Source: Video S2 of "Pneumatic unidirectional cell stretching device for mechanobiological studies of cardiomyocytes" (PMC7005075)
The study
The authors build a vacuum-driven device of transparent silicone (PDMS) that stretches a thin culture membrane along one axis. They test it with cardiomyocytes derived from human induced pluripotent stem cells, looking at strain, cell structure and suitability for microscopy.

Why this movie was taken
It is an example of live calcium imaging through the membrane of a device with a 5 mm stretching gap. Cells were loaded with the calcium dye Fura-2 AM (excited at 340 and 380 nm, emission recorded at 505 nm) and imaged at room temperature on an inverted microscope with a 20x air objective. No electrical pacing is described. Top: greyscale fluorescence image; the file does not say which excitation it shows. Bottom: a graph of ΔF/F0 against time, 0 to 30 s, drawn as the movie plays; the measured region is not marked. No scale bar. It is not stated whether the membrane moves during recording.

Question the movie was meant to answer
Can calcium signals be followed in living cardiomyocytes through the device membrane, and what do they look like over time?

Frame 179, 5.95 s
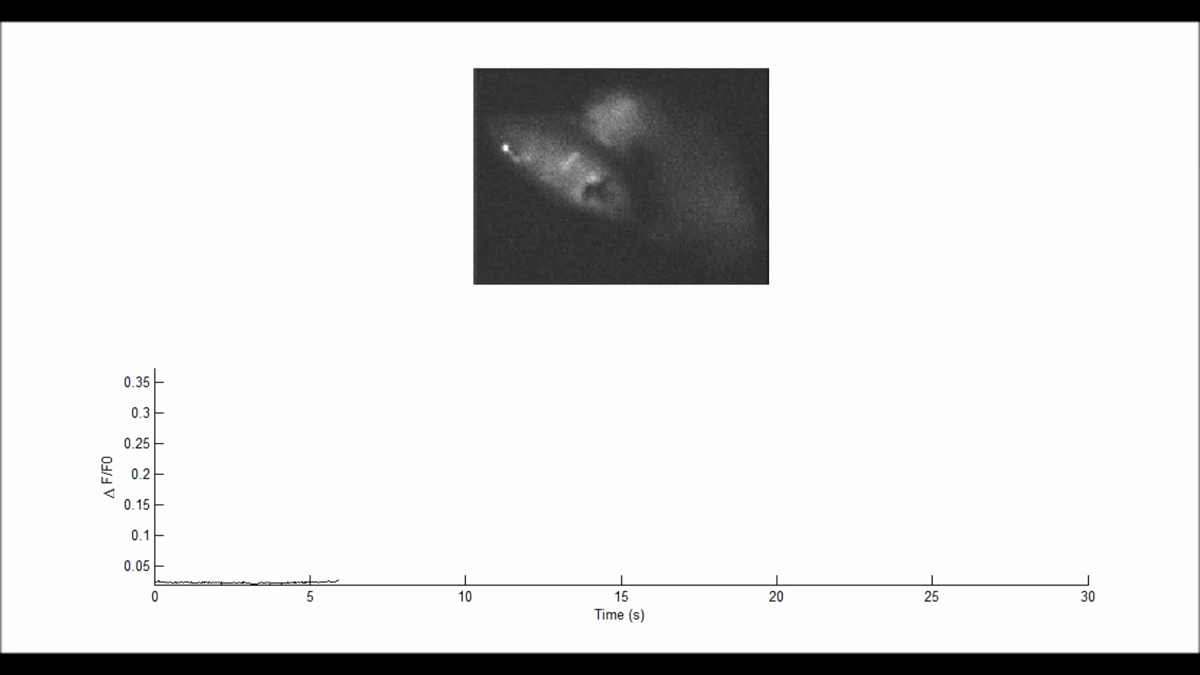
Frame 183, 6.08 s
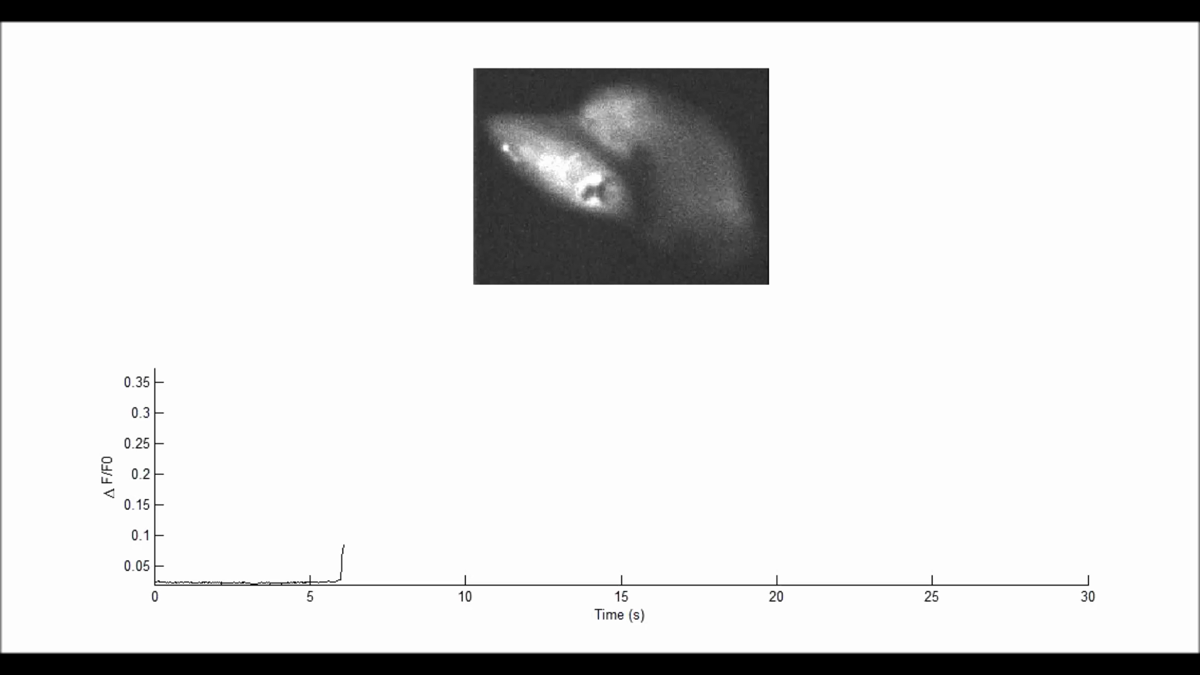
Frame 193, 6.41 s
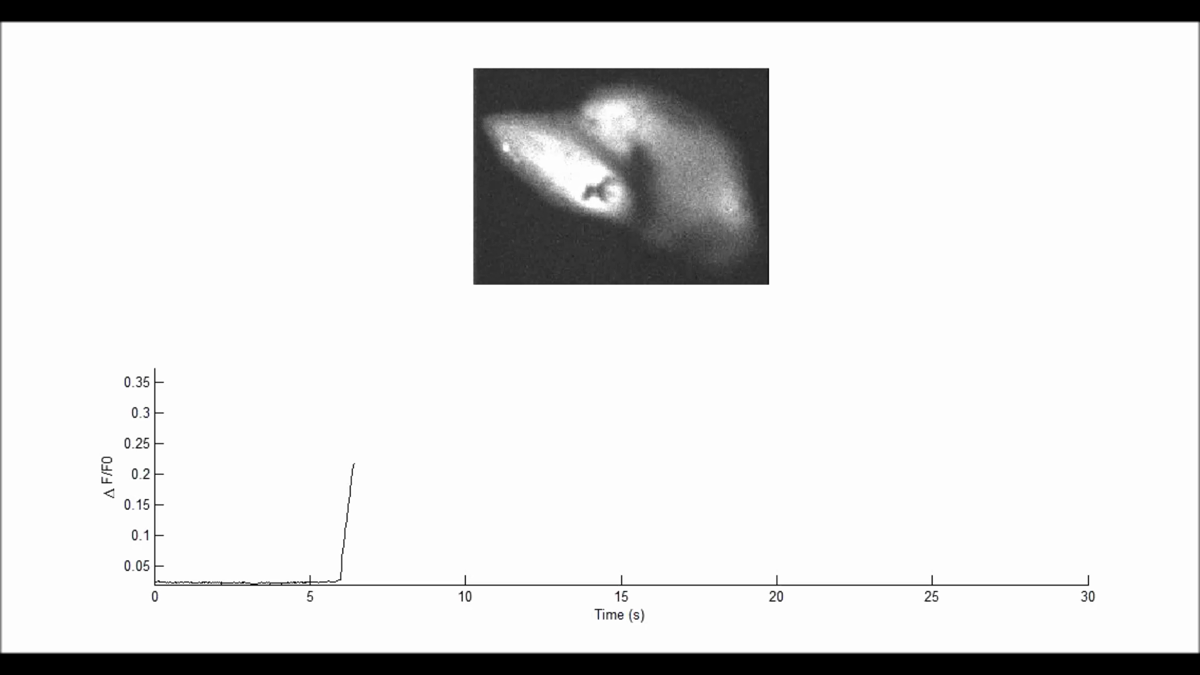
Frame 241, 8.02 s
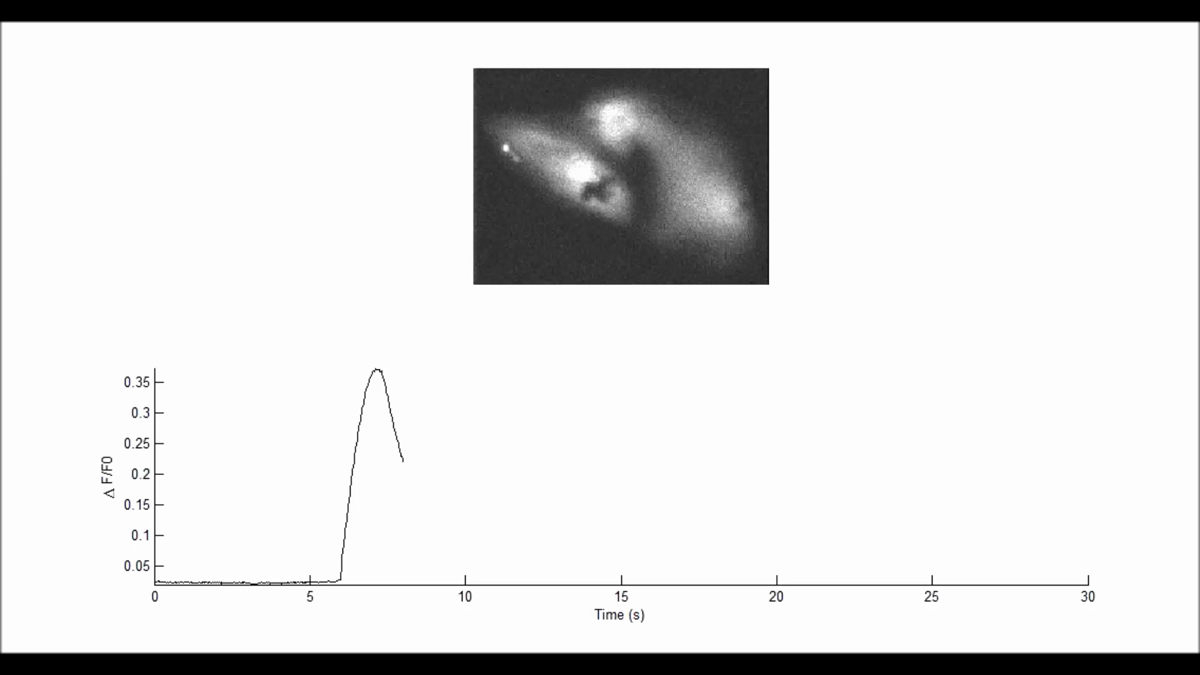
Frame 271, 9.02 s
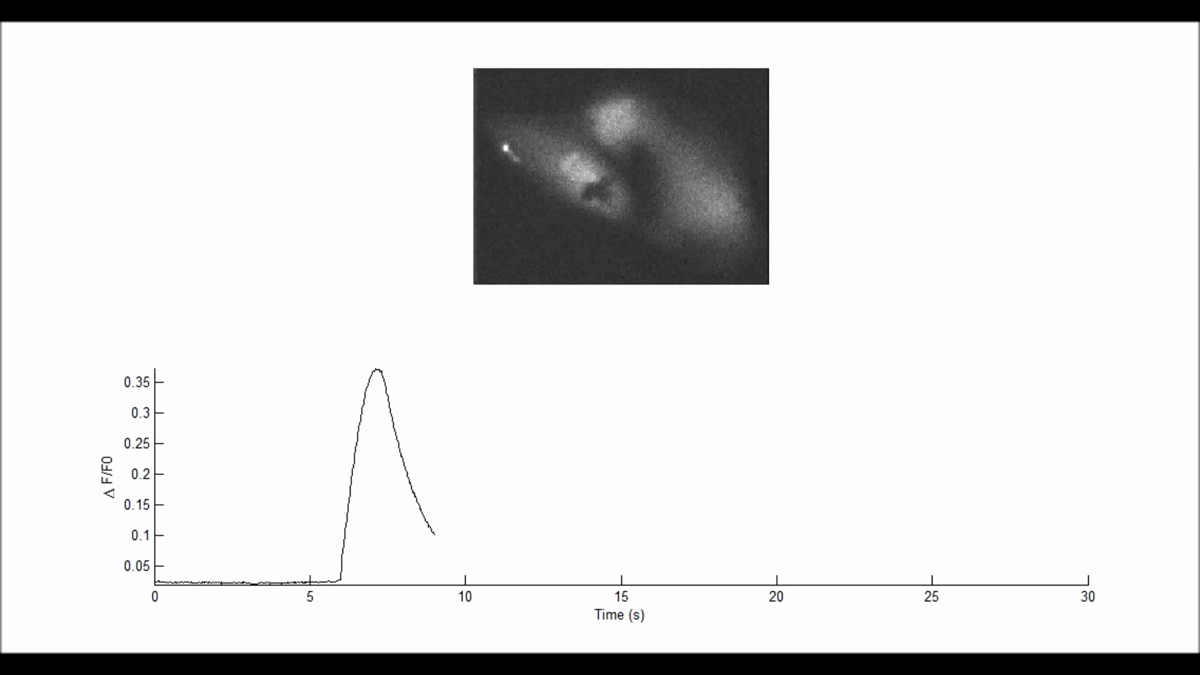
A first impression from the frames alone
A slow diastolic calcium ramp precedes all three shared transients, in the same part of the group. Seen: before onsets near 6.0, 16.1 and 27.35 s, the spindle cell brightens gradually. The rounded neighbour follows by a smaller amount, while the far region and the cell-free background stay almost level. The published trace lifts by only a few thousandths. Known: in pacemaker cells, late-diastolic release can drive inward sodium-calcium exchange current. Inference: the spindle cell and rounded end may approach threshold first and pace the group. The ramp could equally be the result of depolarisation opening calcium channels. Three of three is suggestive, but voltage is not recorded and no cell leads the abrupt jump itself.

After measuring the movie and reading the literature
One cell's calcium creeps up before beats
In one small group of human stem-cell-derived heart cells, a spindle-shaped cell slowly brightens for about two seconds before each of three recorded beats, and separate local calcium flashes add clearly to that rise before two of the three.

Whether the spindle cell paces its group cannot be decided here. That would need voltage, channel or store block, or silencing of single cells, and none was recorded. What can be decided is that the pre-beat rise exists.

In one group and one recording, the spindle-shaped cell brightens for about 2.4 s before 3 of 3 shared beats, by 8-20% of its diastolic level in the middle and 15-34% in the taper. The rounded neighbour rises 4-8%. The far region and the cell-free background do not follow. The cell does not move during this time, and the authors' own curve shows the same rise. It is not an artefact.

The rise has two components. One consists of separate local flashes that brighten within one or two kept frames and fade over a few tenths of a second, some repeatedly at one spot beside the vacuole. The spindle shows 18, 16 and 3 of them before the three beats; the rounded part shows 1 in all, the far region and background none. In beats 1 and 2 the pixels they touch hold 79% and 72% of the spindle ramp, in beat 3 only 13%. The other component is smooth: spindle pixels never touched by a flash rise by 3.5-4.3 grey levels before every beat.

Flashes look like local release from internal stores, and I hold store release the likelier main source of the ramp, at about 55%. Several measurements speak against a simple version. Beat 3 has a ramp with few flashes. More than a third of flashes in beats 1 and 2 come before the final 2.5 s and trigger no beat at once, and their rate does not climb consistently. The rounded part ramps almost without them. Every region starts the abrupt jump within the same 67 ms in 3 of 3 beats. Slow depolarisation therefore remains a serious rival, and sparks in these cells can themselves depend on L-type channels.

The source paper plots the regional difference in Fig. 5c but says nothing about it. The graph in the movie matches ROI 3, the flat region. The only other movie has no calcium signal.

The nearest known result is in sinoatrial cells, where local releases build a late diastolic calcium elevation before the beat. Repeated sparks and local releases are also reported for hiPSC cardiomyocytes. What remains new is their uneven distribution within one coupled, slowly beating group: a new case of a known kind.

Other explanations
1. Slow depolarisation opens calcium channels and the ramp is its consequence: about 35% as main source. For: the smooth component is similar in 3 of 3 beats and appears in the rounded part without flashes; all regions lift in the last 0.1-0.3 s; sparks in hiPSC cardiomyocytes were reduced 61% by nifedipine, so flashes could also be secondary. Against: flashes are local and asynchronous, and the far region stays flat for most of the ramp, though it may express fewer channels or be less well coupled. Untested: no voltage.
2. Calcium leak or overload in a vacuolated, perhaps unhealthy cell that does not pace the group: about 40% as regards pacing; compatible with store release. For: most active site lies beside the vacuole; flashes occur without a beat; no region leads the jump in 3 of 3 beats. Against: similar lead time in 3 of 3 beats.
3. Scattered light from the spindle explains the rounded part's rise: about 10%. Against: own bright focus in 2 of 3 beats, and a flat gap region.
4. Motion, focus, bleaching, compression or display scaling: under 3%. Against: checks and the authors' ROI 1 curve. A 340/380 ratio could not be formed from the video.

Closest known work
Nearest: PMC3695077 (opened, passages), rabbit sinoatrial cells, 2D camera and patch clamp: a waxing ensemble of local calcium releases makes a late diastolic calcium elevation before beats, more synchronised in short cycles; many releases also occur early. Same: pre-beat rise plus local releases, some early. Differs: single native pacemaker cells, much faster cycles, voltage recorded.
PMC3567046 (opened, passages): repetitive same-site sparks in hiPSC cardiomyocytes, 61% nifedipine-sensitive, reported as not associated with whole-cell transients. Same cell type and repeated sites; no pre-beat ramp in the passages read.
PMC13466060 (opened, passages): says local releases were reported in hiPSC cardiomyocytes and couple the two clocks, citing Mazgaoker et al. 2023 (not opened).
PMC5612473 (opened, passages): local diastolic releases in guinea-pig sinoatrial cells.
PMC6078349 (opened, passages): voltage and calcium together in hiPSC cardiomyocytes; calcium rises after the upstroke; no pre-beat ramp in the passages read.
PMC3069979 (opened, passages): ryanodine slows hiPSC cardiomyocyte transients. PMC10607246, PMC6042741, PMC10255768 (opened, passages): less close.
Left as new: only the uneven distribution within one coupled group (ramp strong in one member, weak in a second, absent in a third region) at intervals of 10-11 s.

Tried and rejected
Rejected: motion (0.1 px or less), lamp or background change, repeated frames, temporal blending in diastole (lag-1 correlation about 0 in the far region), glare onto the rounded part.
My own first claim that the ramp is largely built from flashes was tested and narrowed: it holds by area in 2 of 3 beats and fails in the third. A rise in flash rate towards the beat is not consistent: per 1.25 s from 5 s (5.5 s for the first bin) before onset, beat 1 gives 5, 2, 8, 3; beat 2 gives 0, 6, 4, 6; beat 3 gives 0, 0, 0, 3 (first bins are incompletely covered in beats 2 and 3).
The link of shorter interval (10.1 s) to more flashes than the longer (11.3 s) rests on two intervals and is not used as evidence.
Reading the ramp from the video's graph failed because the curve merges with the axis. A lead of the spindle at the jump could not be established: it reaches a larger fraction of its early rise first, but clipping and a faster local upstroke give the same result. Whether ramps occur without beats cannot be tested with three beats.

